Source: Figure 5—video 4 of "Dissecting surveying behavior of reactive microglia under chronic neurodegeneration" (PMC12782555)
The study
The authors infect mice with prions, cut acute slices of cerebral cortex at different disease stages, and film how microglia and other myeloid cells move and interact with neurons, compared with slices from non-infected mice.

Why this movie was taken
It is one of a set of close-up examples of contacts between myeloid cells and neurons. The slice is from a Cx3cr1/EGFP mouse infected with the SSLOW prion strain, at the early clinical stage. EGFP (green) labels myeloid cells, including microglia; the mice lack functional Cx3cr1. Hoechst (blue) stains nuclei; the authors use it to locate neurons. The dashed circles, added by the authors, mark two neurons to follow. Single panel, widefield fluorescence, 10x objective; slices about 20 µm thick, imaged as 10 optical sections 2 µm apart. One frame every 5 min for 3 h. Scale bar 20 µm. The file appears to be a screen recording of a slide, so player controls can appear; their clock is playback time.

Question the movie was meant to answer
How do the position and shape of the green cells relate to the circled neurons, and does this change over the recording?

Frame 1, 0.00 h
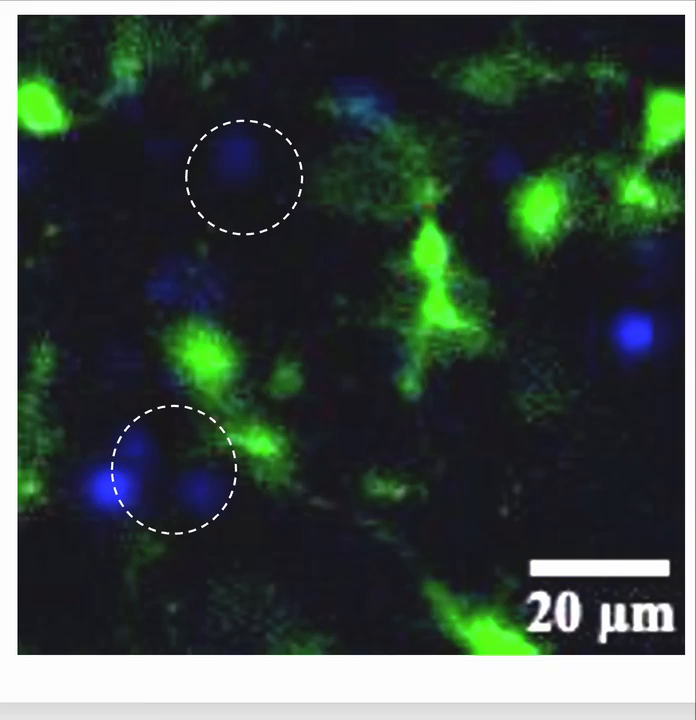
Cortical microglia and other myeloid cells share this slice with neurons whose soma and dendrites are unlabelled, so each neuron is known only by its Hoechst-stained nucleus. In healthy cortex, microglia hold fairly fixed territories and sample neurons with fine, motile processes. In prion disease they become reactive, and other work describes them enveloping neuronal bodies and sometimes engulfing them. EGFP replaces Cx3cr1 here, so these cells also lack the receptor for neuronal fractalkine, a signal that normally helps restrain microglia. The film asks whether such cells approach, hold or leave two chosen neurons over 3 h.

At the start, the myeloid cells look reactive: many have compact, bright bodies about 8–10 µm across with few resolved branches, although fine processes could be missed at this resolution. One elongated pair of EGFP-rich lobes may be a single constricted cell or two cells touching. The circled neuron with a single dim nucleus has no obvious EGFP beside it. The other circle holds dim nuclei, with a brighter one at its border, and a myeloid cell abuts its edge next to a second, rounder cell. Neither neuron is visibly wrapped. Apparent contact could still be overlap in depth, and one frame cannot show whether any cell is moving.

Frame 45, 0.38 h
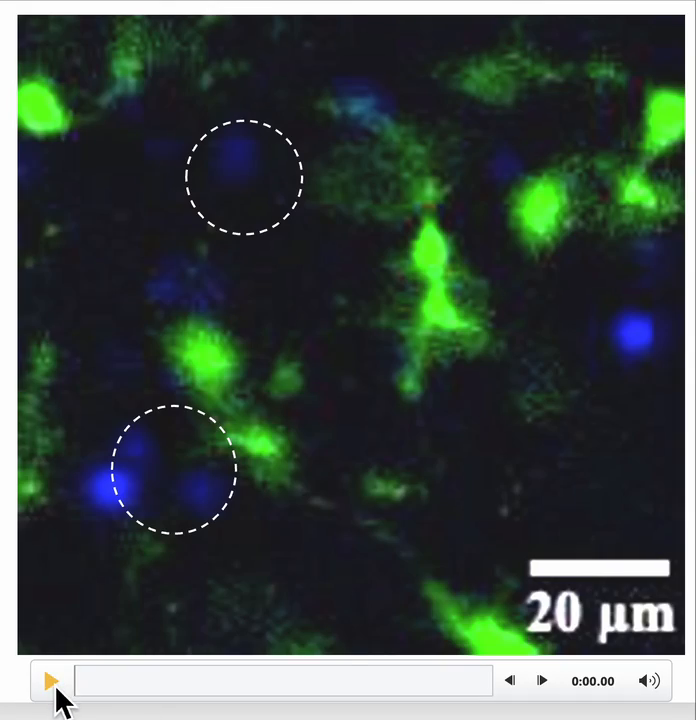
The myeloid cells and neuronal nuclei show no change, but this is not evidence that the cells are resting or that the contact is stable. The player still reads 0:00.00, so this is almost certainly the first time point held on screen, with little or no biological time elapsed. Even the dimmest EGFP-positive texture and the outlines of the cell bodies are identical, whereas living microglia would be expected to shift at least some processes over 20 min.

The starting arrangement therefore still stands: one circled neuron has no obvious myeloid neighbour, and the other has an EGFP-positive cell at its edge. Whether that cell is holding on to the neuron, passing by or only overlapping it in depth remains open until the recording advances.

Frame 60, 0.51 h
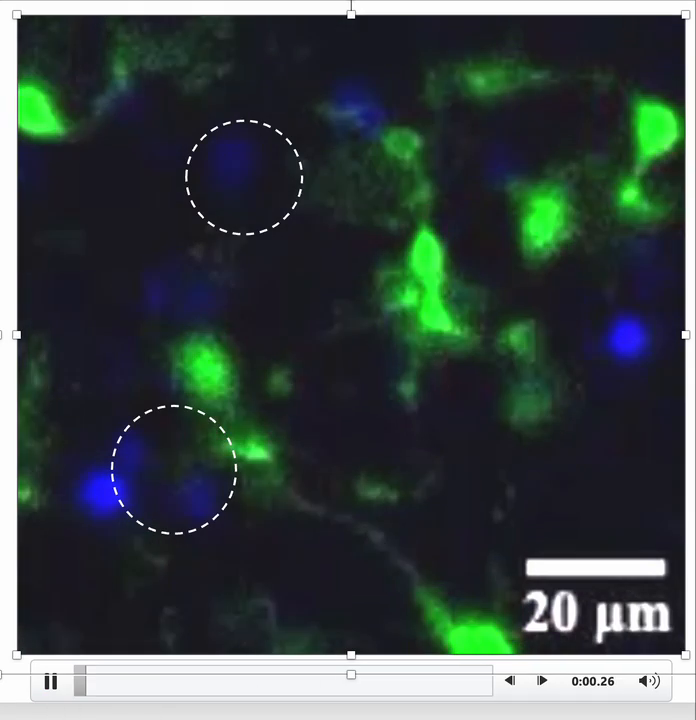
The myeloid cells now show their first real changes, with small shifts in body position and shape. Playback has only just begun: the player bar is about 3% along, so probably only one or two 5-minute steps have passed. The nuclei and most cells move together by about 1 µm, which is slice drift. Beyond that, one rounded cell near the elongated pair shifts by roughly another 2 µm, and an EGFP-positive lobe appears against the pair's flank, either a new protrusion or a neighbouring cell. Other dim bodies, including one above the pair, sharpen abruptly. Those cells may have moved in depth, but refocusing or the loss of image blockiness could produce the same effect.

A thin process, only hinted at before, now runs from a large myeloid cell toward the one abutting the lower circled neuron, though whether they touch is unresolved. That abutting cell looks narrower but stays put. The upper circled neuron still has no obvious myeloid neighbour, and neither is wrapped.

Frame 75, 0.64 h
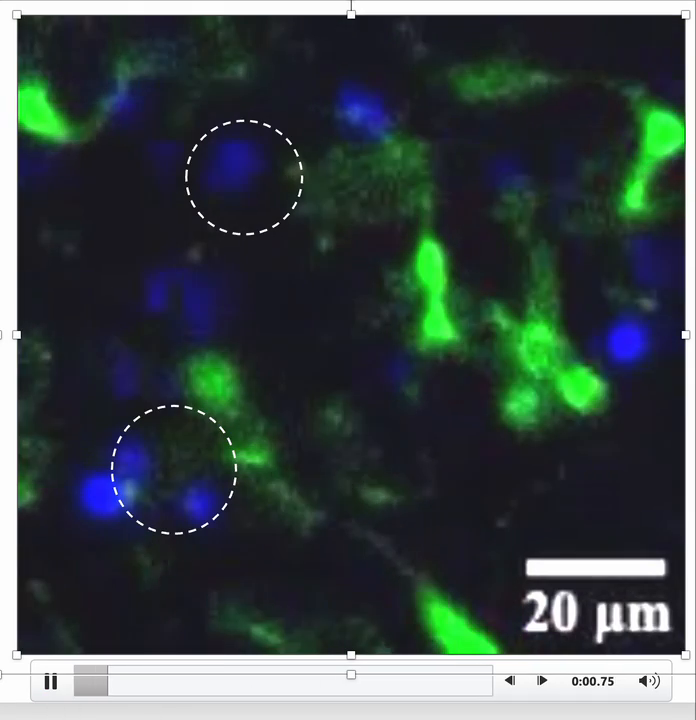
Some of these myeloid cells are changing shape fast, and probably crawling, while their neighbours stay put. Each image update appears to be one 5-minute step, so about 10 minutes separate these two frames. Beside the elongated pair, one rounded cell first stretches along one axis and dims, its centre moving only about 2 µm. In the next step its old place empties, and a faint tail runs along that axis to a compact body roughly 16 µm farther on. That looks like a soma flowing into its leading process while the rear retracts, probably driven by actomyosin, and would mean about 3 µm/min within that step. The identity is not secure, however: a two-lobed cell already had a bright lobe within 2 µm of that spot one step earlier, so tail and body may belong to different cells. Either way this is unlike healthy young cortical slices, where microglial somata stay largely in place (PMC13365027).

The lobe on the pair's flank vanishes as that two-lobed cell brightens, then a rounded cell appears farther along. This may be one migrating cell, though 5-minute gaps and depth changes leave its identity uncertain. The movers now cluster near an uncircled nucleus.

Neither circled neuron gains a wrapping cell. The myeloid cell abutting the lower one remains, dimmer, as its neighbour edges closer.

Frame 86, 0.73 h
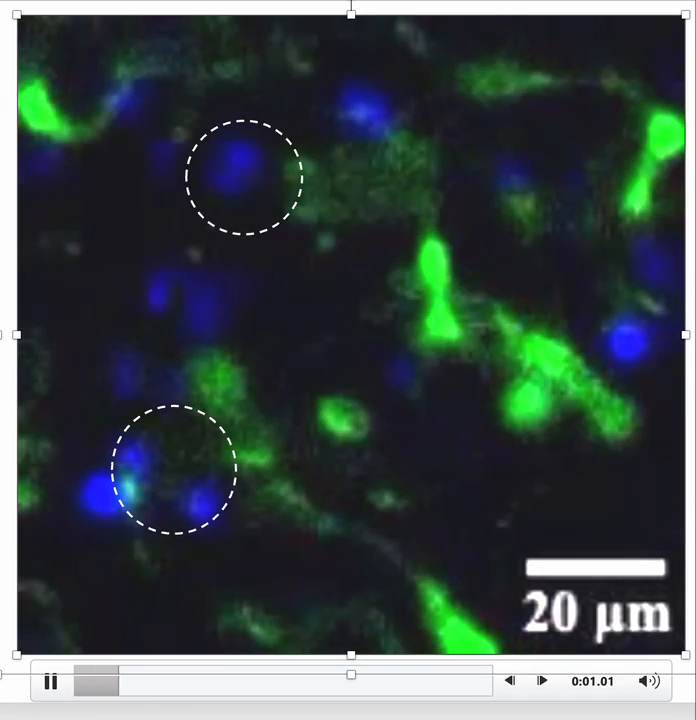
The motile myeloid cells keep remodelling within what appears to be a single 5-minute step, while the elongated pair stays put. In the cluster, the upper cell loses its faint trailing tail and brightens into a diagonal body. The compact cell beyond it is replaced by a dimmer extension reaching about 5 µm farther out. That cell may have stretched and crawled on, probably by actin-driven protrusion, though the two cells now overlap too closely to separate. An oval EGFP-positive cell with a dim centre also appears where there was only a smudge, so it more likely rose into focus than migrated in from the side.

The upper circled neuron now has a possible contact: a faint EGFP-positive sheet spreads about 3 µm into its circle, still short of the nucleus. At the lower neuron, a small EGFP-positive spot brightens between two nuclei, perhaps a process tip or autofluorescent debris. The abutting cell remains, and the thin process from the large cell now looks nearly continuous with it. Neither neuron is wrapped.

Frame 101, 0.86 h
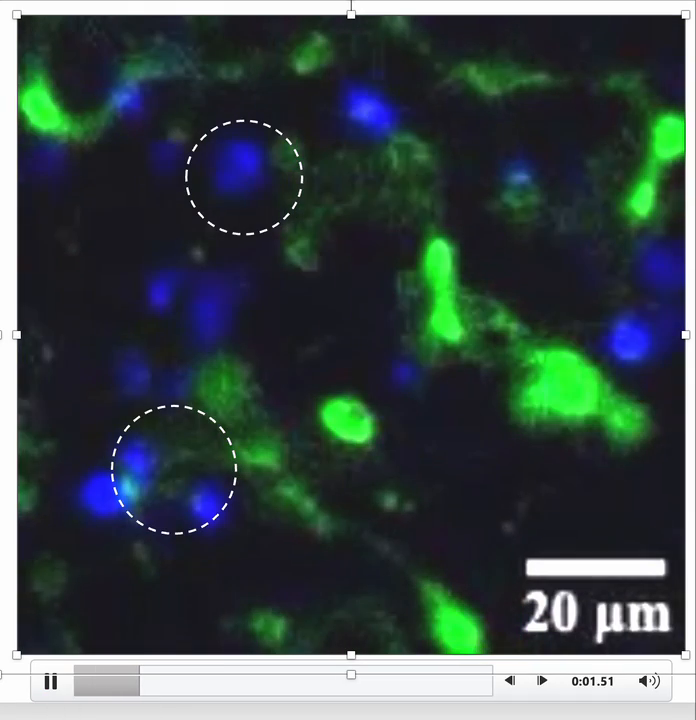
The motile myeloid cells have stopped advancing and are gathering into one compact mass, over what appears to be two 5-minute steps. The diagonal body and the rounded cell beside it first close the gap between them, then form a single bright body about 12 µm across, while a smaller lobe stays at the far end. A migrating cell may have drawn its mass together by actomyosin contraction, or two cells may have stacked in depth. The saturated EGFP hides any boundary, so this is not evidence of fusion. The elongated pair holds its place.

The oval cell brightens without travelling, supporting a rise into focus. Its off-centre dim area could be a vacuole or a nucleus.

At the upper neuron, the sheet thins to faint strands and leaves a small EGFP patch nearer the nucleus, possibly a process sampling the soma. At the lower neuron, the abutting cell and the spot persist, with a faint strand now inside the circle. Neither neuron is wrapped.

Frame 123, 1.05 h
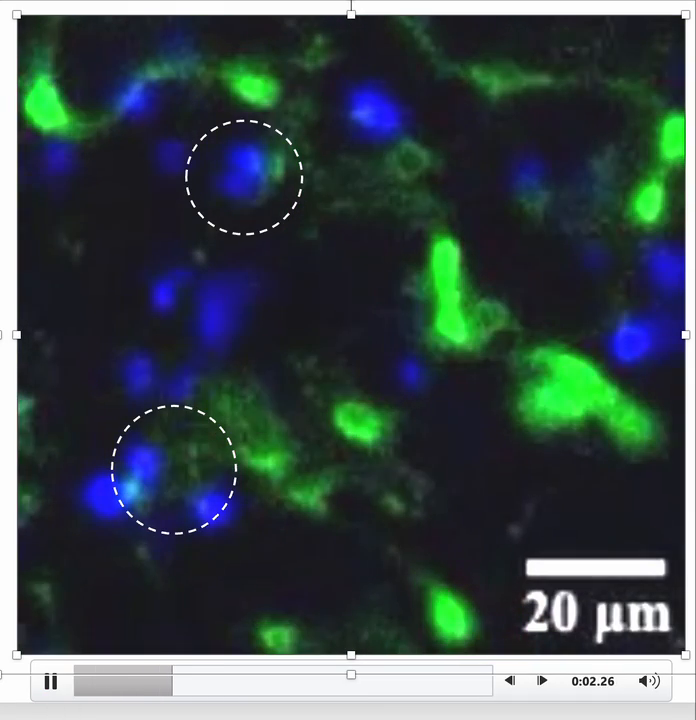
Myeloid cells probe the upper neuron more closely over what appear to be three 5-minute steps. Its faint EGFP patch nearly vanishes, then in the last step a brighter strip about 5 µm long lies against the nucleus, on the side facing the diffuse EGFP sheet. This is probably a process tip or lamella pressing on the soma, although overlap in depth remains possible. It covers only one side, so the neuron is not wrapped. A compact cell also brightens in place just outside the circle as another nearby fades, which could be cytoplasm flowing between positions or two cells changing depth.

The elongated pair loses most of its waist and becomes a rod, favouring one constricted cell over two touching cells. The gathered mass stretches toward its smaller lobe. The oval cell briefly extends a side lobe, then shrinks without travelling.

At the lower neuron, the abutting cell stays, while its rounder neighbour dims and spreads. The thin process from the large cell is no longer continuous, so that link was either retracted or left focus.

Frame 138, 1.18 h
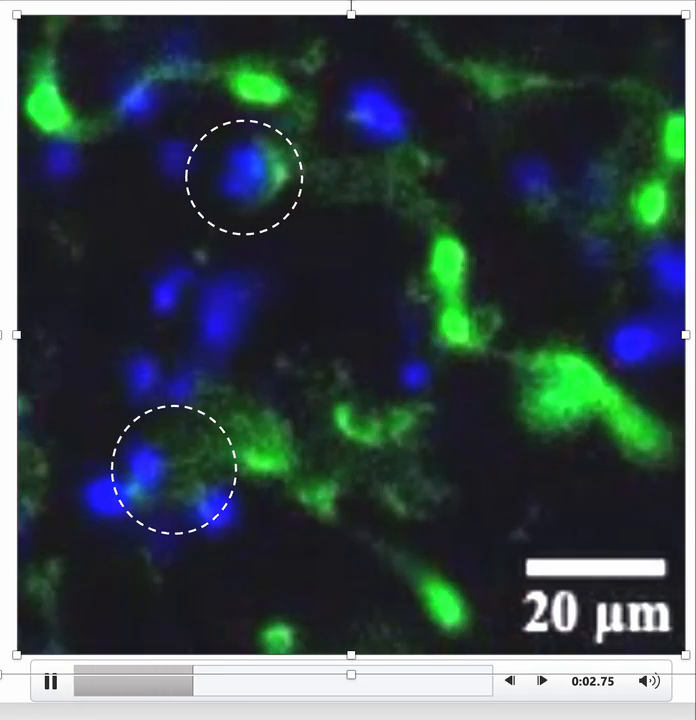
A myeloid process is holding its position against the upper neuron, not just tapping it. Over what appear to be two 5-minute steps, its EGFP strip persists and grows to about 8 µm, curving along the same side of the nucleus. This probably reflects actin-driven spreading over the soma. The opposite side stays bare, so it is at most partial coverage.

The oval cell transforms fastest. Within the first step its compact body becomes a dimmer crescent, and then a second arm brightens beside it. It may be spreading into curved lamellae, perhaps around something unlabelled, but it could also be leaving focus. No nucleus is visible in the hollow.

The large cell's process reappears toward the neighbour of the lower neuron's abutting cell, as its body shifts about 2 µm that way. The abutting cell brightens while the spot between the nuclei fades; this neuron is not wrapped.

The elongated pair pinches again, so my one-cell reading is less secure.

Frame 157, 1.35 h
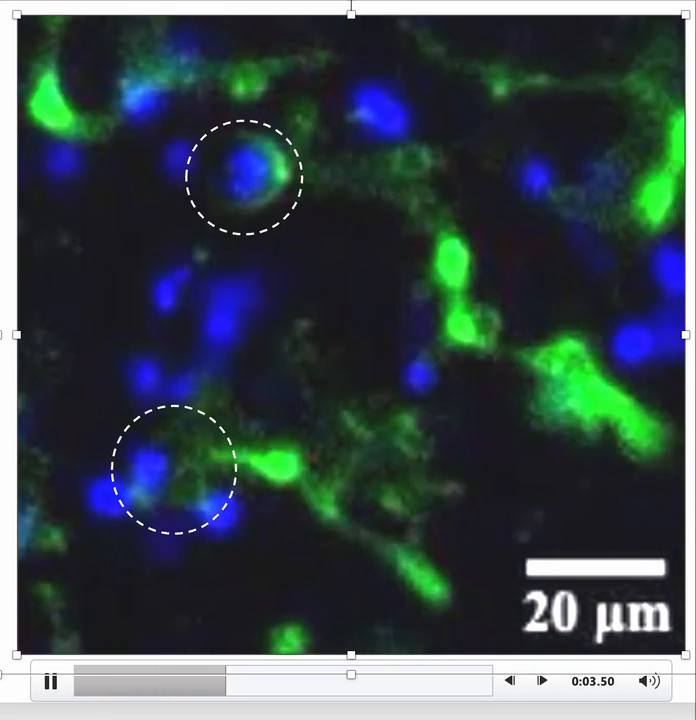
A myeloid process is extending around the upper neuron, turning a one-sided contact into a partial cup. Over what appear to be three 5-minute steps, its EGFP strip lengthens to a thin arc of about 12 µm, hugging roughly half the nuclear outline. Steady growth along the nucleus suggests actin-driven spreading over the soma rather than chance overlap, although the membrane is unlabelled. The far side stays bare. The myeloid cell just above dims steadily meanwhile; it may be feeding cytoplasm into the cup, or simply leaving focus.

At the lower neuron, the abutting cell draws its broad, diffuse body into a compact soma and, in the last step, shows a tapered process reaching about 4 µm into the circle. This looks like directed probing, not wrapping. The large cell's soma slides 5–6 µm along its process toward that cell's neighbour.

The gathered mass contracts, then re-elongates. The oval cell's crescents fade within one step, weakening my idea that it was enclosing something.

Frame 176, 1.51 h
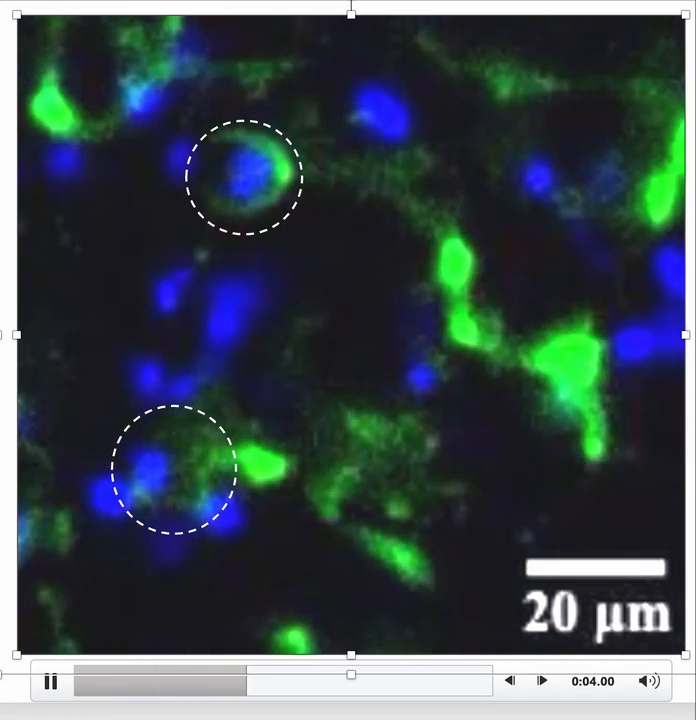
The myeloid cup around the upper neuron is still growing: over what appear to be two 5-minute steps, its EGFP arc thickens and both ends creep farther around, covering perhaps 60% of the outline. Above the nucleus a dark gap of 1–2 µm now separates the two, as expected if the process follows the unlabelled soma surface. This strengthens partial envelopment over chance overlap. The opposite side stays open, and the nucleus looks intact, so nothing indicates engulfment. The cell above fades further, still compatible with feeding the cup or leaving focus.

At the lower neuron, the abutting cell's soma advances 2–3 µm as its narrow process gives way to diffuse EGFP inside the circle, probably a spreading lamella followed by the cell body. The large cell's soma moves another 5 µm or so toward that cell's neighbour.

The gathered mass first sprouts a thin second arm beside its far lobe; the lobe then disappears as the arm brightens and the body becomes triangular. It is probably switching its leading protrusion, reorienting rather than settling.

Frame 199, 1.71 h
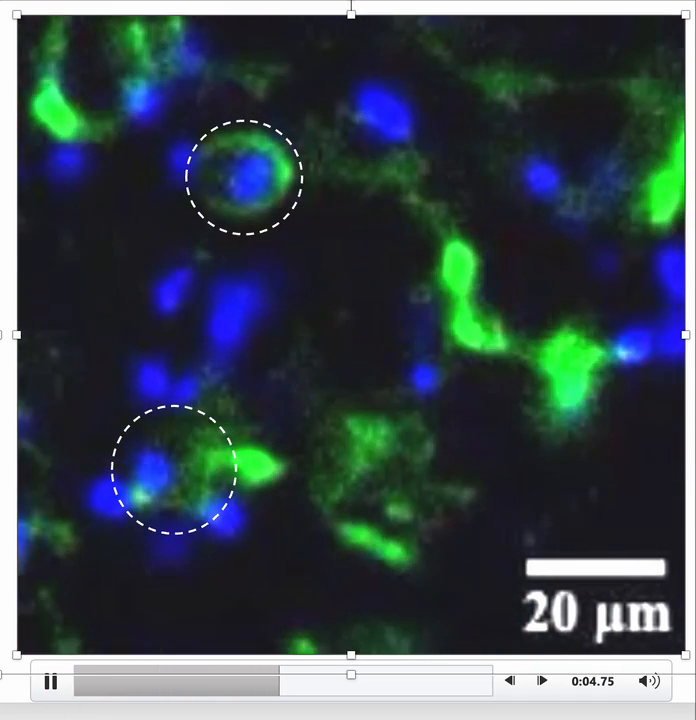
The myeloid cup is closing around the upper neuron's body, over what appear to be three 5-minute steps. Its EGFP arc becomes an almost complete ring about 13 µm across, still thinnest on the side that was bare. A much dimmer gap, widest on that side, separates it from the off-centre nucleus, so the process probably follows the soma surface rather than the nucleus. That supports envelopment, at least in this plane, but closure above and below is unresolved. The nucleus remains in place and unfragmented, so engulfment is not shown.

At the lower neuron, the abutting cell advances only about 1 µm, but its process brightens again inside the circle. On the far side of that nucleus, the small EGFP spot seen earlier brightens again at the same place in the tissue. It may be a recurrent process tip or debris fixed there, drifting in and out of focus. The neuron is probed but not wrapped. The large cell's rod-shaped soma slides another 4 µm or so.

The gathered mass withdraws its long arm within one step, then sends a short tip to an uncircled nucleus, where EGFP and Hoechst now overlap. This supports rapid switching of protrusions. The elongated pair meanwhile spreads a foot toward the mass.

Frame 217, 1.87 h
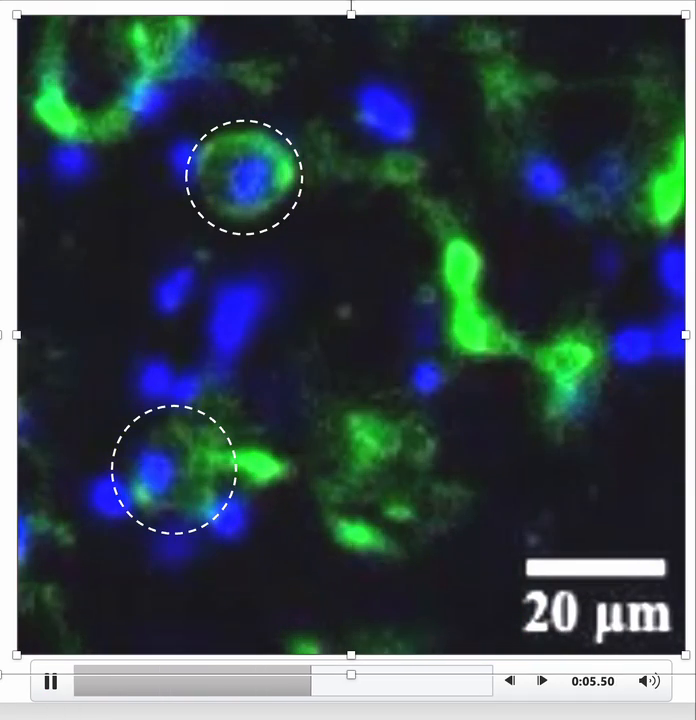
The myeloid envelope around the upper neuron is consolidating. Over what appear to be three 5-minute steps, EGFP fills in along the side that was last to be covered, closing the ring at about 14 µm across. The side contacted first is still brightest, as expected if a cup spread from there. The nucleus stays put and intact. The gap beside it is no longer empty: on the late-covered side it now carries faint EGFP nearly as bright as the thin rim there, so part of the sheet probably lies over or under the soma. This looks like sustained wrapping rather than engulfment; closure in depth remains unproven.

At the lower neuron, the abutting cell's soma holds its place while its diffuse EGFP persists inside the circle without forming a ring. The large cell's rod-shaped soma shortens into a compact oval, its rear probably contracting.

The gathered mass loses its overlap with the uncircled nucleus in the first step, so that contact was brief or a depth overlap. It then shrinks and dims, probably spreading or leaving focus. The elongated pair's foot narrows into a thin bridge toward it. Near the upper neuron, another myeloid cell's curved process brightens around an unlabelled space, possibly a second soma or a vessel.

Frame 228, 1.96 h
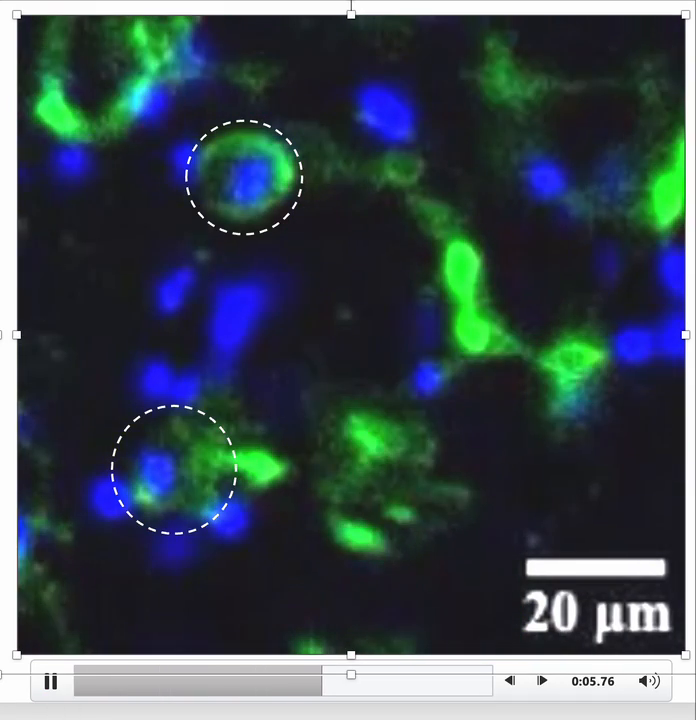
The myeloid envelope around the upper neuron holds through what appears to be a single 5-minute step: its closed EGFP ring keeps its diameter and the nucleus stays intact inside. That fits a maintained wrap rather than engulfment in progress. At the lower neuron, the abutting cell also stays put, its diffuse EGFP inside the circle still not forming a ring.

The active remodelling is between the uncircled cells. The lower lobe of the elongated pair rounds up as its broad foot dims and narrows, probably drawing cytoplasm back into the soma, while the thin bridge to the gathered mass persists. A second fine process from its base now shows more clearly, reaching a small uncircled nucleus. The mass brightens again and pushes a tapered tip about 2 µm toward neighbouring nuclei, nearly meeting one, so its earlier dimming was not lasting withdrawal. The spread-out neighbour of the lower neuron's abutting cell gathers EGFP into a brighter streak, by cytoplasmic flow or a depth shift.

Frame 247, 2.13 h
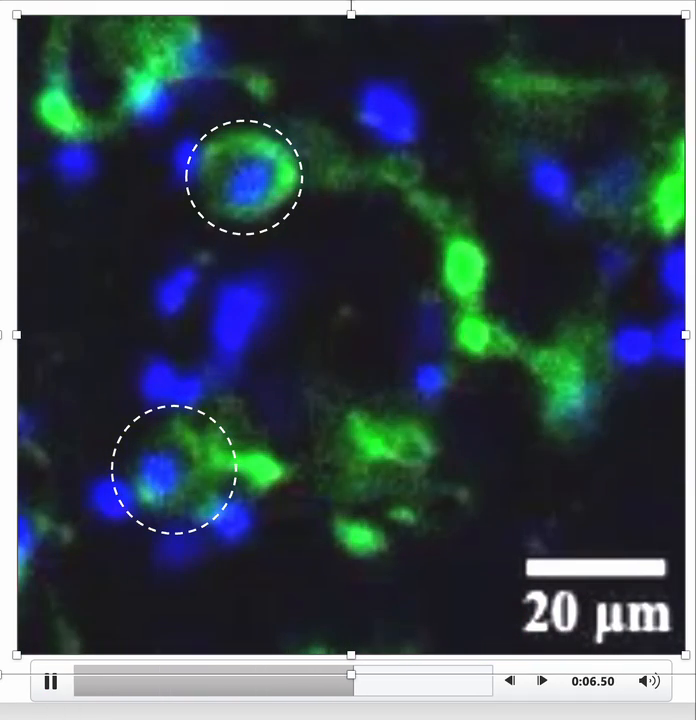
The upper neuron stays enveloped through what appear to be three more 5-minute steps. Its EGFP ring keeps a diameter of about 14 µm and brightens a little, and the nucleus is still intact inside. A stable wrap with no shrinkage argues further against engulfment in progress. Dim EGFP beside the ring now runs almost continuously to the elongated pair's upper lobe, so a long arm from that lobe may help supply the wrap, though separate cells lined up would look similar.

The pair's EGFP shifts toward its upper lobe, which rounds up as the lower lobe shrinks and the waist thins, probably by cytoplasmic flow through the neck. The fine process to the small nucleus fades. The gathered mass loses its tapered tip in the first step, then spreads into a dim, ragged body over another nucleus, possibly its own.

At the lower neuron, the abutting cell's soma holds while EGFP inside the circle strengthens into a band, suggesting deeper probing but still no ring.

